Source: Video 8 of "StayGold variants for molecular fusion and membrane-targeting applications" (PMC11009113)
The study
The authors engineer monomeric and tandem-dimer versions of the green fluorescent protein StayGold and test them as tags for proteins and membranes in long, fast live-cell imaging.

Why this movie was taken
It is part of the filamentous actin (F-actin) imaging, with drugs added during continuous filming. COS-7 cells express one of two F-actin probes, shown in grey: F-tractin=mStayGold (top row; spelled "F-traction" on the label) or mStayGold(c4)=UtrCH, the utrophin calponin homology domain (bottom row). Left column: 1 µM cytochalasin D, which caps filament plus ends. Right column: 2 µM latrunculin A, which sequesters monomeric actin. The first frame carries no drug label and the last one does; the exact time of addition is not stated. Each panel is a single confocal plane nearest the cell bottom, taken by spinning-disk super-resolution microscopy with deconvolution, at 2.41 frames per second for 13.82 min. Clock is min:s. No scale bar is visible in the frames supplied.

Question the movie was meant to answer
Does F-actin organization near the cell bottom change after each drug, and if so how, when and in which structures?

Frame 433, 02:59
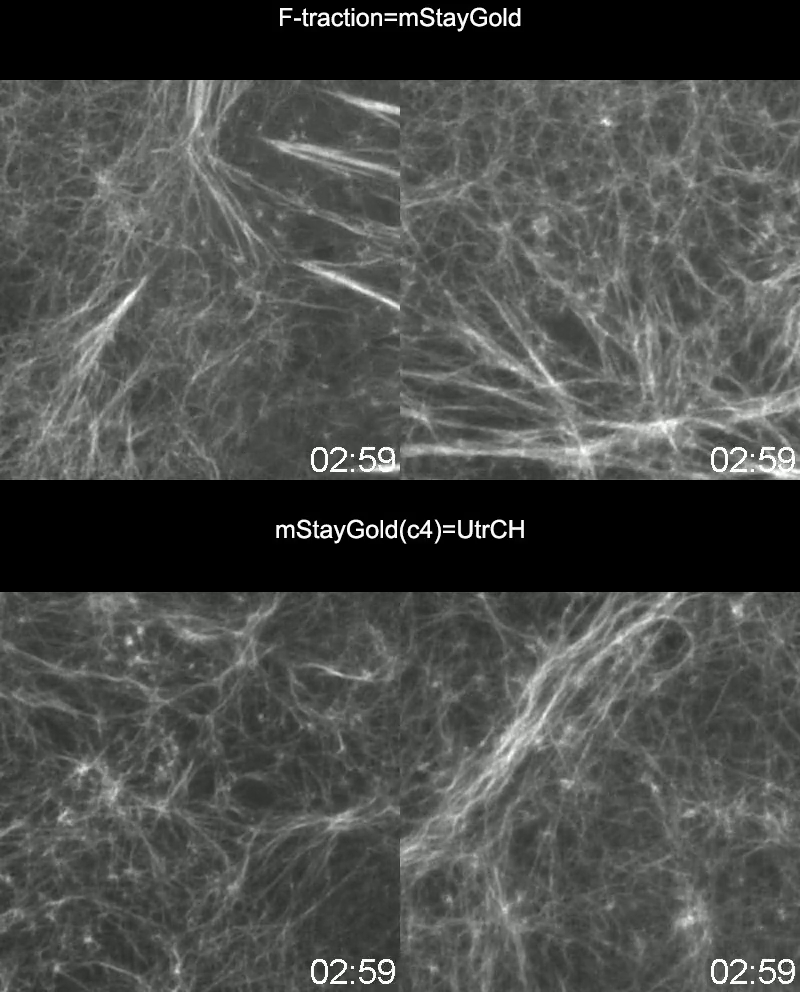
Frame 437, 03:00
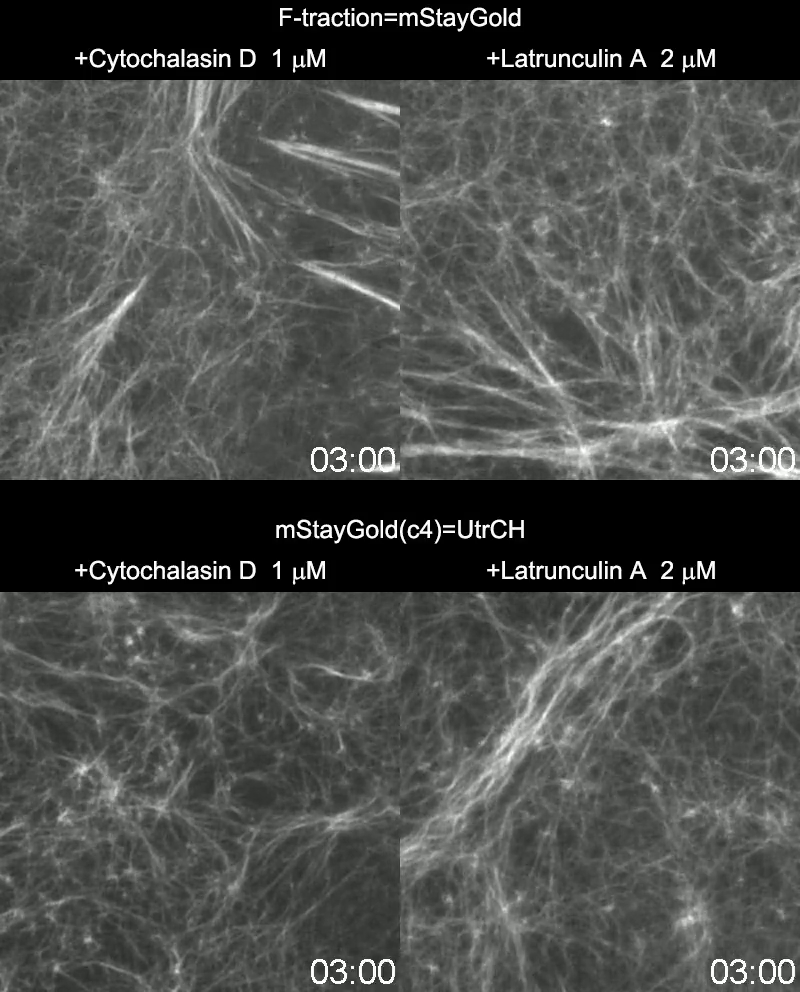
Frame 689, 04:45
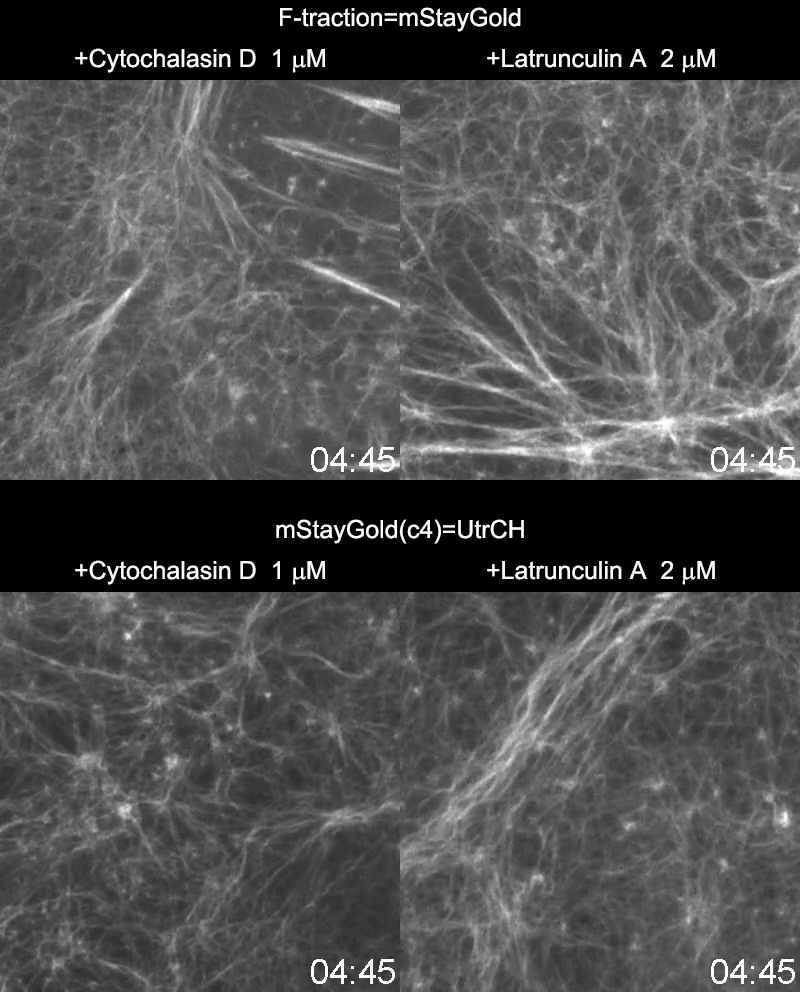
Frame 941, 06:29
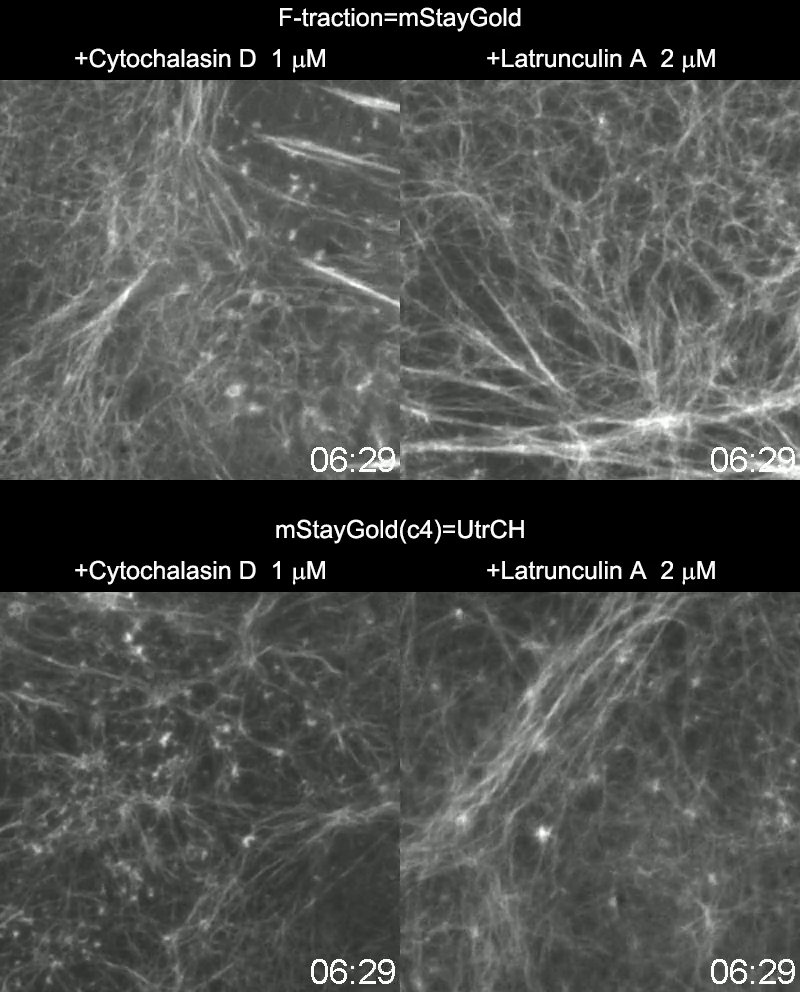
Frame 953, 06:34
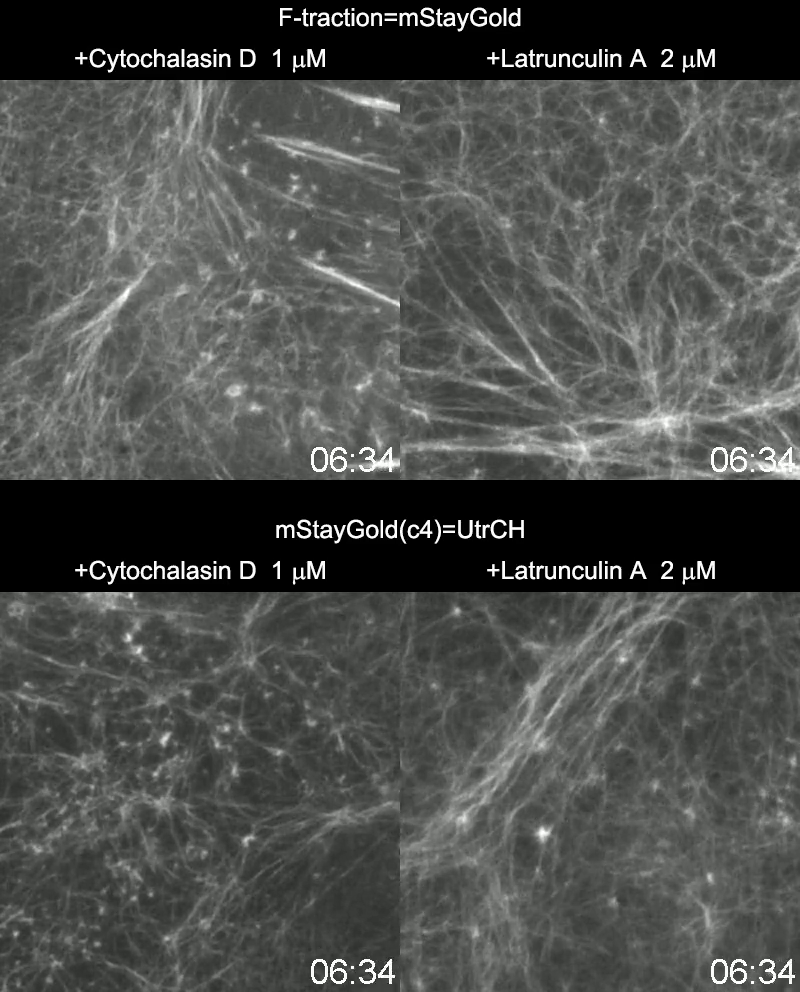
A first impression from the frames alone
One actin focus stays at the same spot for about seven minutes while the surrounding mesh is replaced, and survives until the mesh starts to fail. Seen: a compact bright focus is present at 02:59 and recurs at essentially the same place in the supplied frames through 09:50. It brightens and sometimes has a close neighbour (clearly at 08:26-08:40 and 09:27-09:37), and is no longer distinct after about 10:13. It shifts sideways with the rest of the field around 03:09, so it is not a fixed camera defect. The notes treat foci as transient and report only that an upper-mesh focus enlarges at 08:26; they do not say it is one site held from before the drug label. Inference: it is a stationary, probably membrane- or substrate-anchored nucleation site (clathrin plaque, podosome-like core or small adhesion), repeatedly rebuilt despite monomer sequestration. Its fading close to the start of mesh clearing would make it a local readout of the monomer supply. Whether it is continuous between the supplied frames is not established.

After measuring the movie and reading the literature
One actin spot holds its place for minutes
In one latrunculin-treated cell a bright actin spot about 0.3 µm wide reappears at one place and then holds it for about six and a half minutes, but spots that last for minutes also occur in an untreated cell from the same paper, so this need not be a drug response.

What cannot be tested comes first: no second marker, no photobleaching and one focal plane, so identity, actin exchange and anchoring stay open, and the central claim rests on one site in one cell.

Most bright actin foci in the upper mesh of this COS-7 cell are brief (median about 22 s among 193 linked tracks of at least 10 s). The flagged one is an exception. A compact spot about 0.3 µm wide is visible from 02:47 to 03:41, dims for about 30 s, returns by 04:10 and can be followed to about 10:44, 5.6 to 6.75 min depending on threshold. It wanders with an SD below 2 px relative to the basal nodes. The next-longest upper-mesh site lasts less than half as long. It moves with the field when the field lurches at about 03:02-03:12, so it belongs to the cell. Place and rough duration in the first reading were right; the residence is two episodes, and whether they are the same structure is about 70% likely.

The spot elongates, branches and fluctuates, and its pattern is unrelated to itself after 5.5 min. This fits repeated assembly at one place, an inference. Against uniqueness, 31 of 387 mesh patches keep their pattern as well at 4 min, and at a low threshold several fan sites last as long.

The drug reading fails. In untreated Video 7, 2 foci in the UtrCH cell persist for 4.1 and 5.2 min, though after registration they move about 4-8 px, so they match in persistence rather than strict fixity. In the second latrunculin cell 2 foci last 4-5.5 min and are lost earlier, by about 05:30 and 07:00. Monomer shortage during most of the flagged residence is not shown: mesh contrast stays near its early level until about 07:00. The spot fades from 09:57 to 11:03, inside a general decline. One disappearance is not a readout.

The paper names such structures stars and asters, says they vanish quickly after latrunculin, and gives before/after images only; no residence is reported in the parts read. Nodes in HeLa and NRK vanish within 1-2 min at a lower dose; here drug action was slow. The nearest precedent is clathrin plaques and hotspots, noted in COS cells and held in place by latrunculin. What is left as new is one time course.

My verdict: a real, long-lived actin site of a known kind, one cell, with no demonstrated drug dependence. A clathrin or cortactin marker, photobleaching and several cells with known drug arrival would decide.

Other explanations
1. Unrelated transient foci passing through one place. Against: unbroken links at four thresholds, rms step 0.64 px, longest residence in the upper mesh, high earlier occupancy. For: the 30 s gap and the linker break at 1225/1229. About 10% for the 04:10-10:44 episode; about 30% for linking it to the 02:47 episode.

2. Camera defect, dust or encoding artefact. Against: moves with the field, changes shape, vanishes. About 1%.

3. A passive crossing in the mesh. Against: contrast about 5 times the mesh 90th percentile. For: 31 of 387 mesh patches keep their pattern as well at 4 min, and at z > 3.5 it is not unique in the wider field. About 12%.

4. Latrunculin-induced node or aster, as reported in HeLa. Against: active before the label, and fading at 10-11 min clock time, about 7-8 min after the label, before such clusters appear in HeLa at 600-750 s. About 4%.

5. Actin coat on a static vesicle or endosome. No membrane marker, cannot be excluded; not separated from the general site class.

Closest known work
NEAREST: PMC2731173 (opened, passages). Plaques on the adherent surface last 2-16 min in Swiss 3T3; long-lived clathrin structures and hotspots are noted in COS cells; 5 µM latrunculin A makes plaques stationary for over 20 min. Same: cell family, adherent surface, minutes-long site, repeated events. Differs: clathrin labelled, not actin; it predicts the scaffold would outlive the actin.

PMC5708734 (opened): Arp2/3-dependent cortical actin nodes move on the meshwork; 200 nM latrunculin A removes them in 1-2 min in HeLa and NRK; larger clusters appear at 600-750 s in HeLa. Differs: much faster loss at lower dose.

PMC5511353 (opened, passages): F-actin and N-WASP at plaques in HeLa; latrunculin A increases plaques. No actin residence time in the passages read.

PMC5316839 (opened, passages): vortices, stars and asters at the basal cortex of HeLa; no drug time course of single stars in the passages read.

PMC9576739 (opened, passages): branched actin at clathrin structures; CK-666 prolongs clathrin lifetimes.

LEFT AS NEW: only the time course of one actin focus (and two in a second cell) after latrunculin A in COS-7.

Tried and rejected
A camera defect was rejected by the shared field shift. The mesh-normalized foci count was rejected for late times because mesh contrast collapses and inflates z (rises to 13 while absolute counts fall to 2). Long residences in the fan, stress fibres and the latrunculin/UtrCH bundle are probably fibres, so the uniqueness claim is limited to the upper mesh. The 7.7 min site at (150, 137) in the latrunculin/UtrCH panel lies at the bundle edge and is not counted. My first reading that the untreated UtrCH foci are fixed was wrong: both move about 4-8 px after registration. Uniqueness of pattern retention was not confirmed. The kymograph band before about 01:40 wanders, so presence from the start of the movie is not claimed.

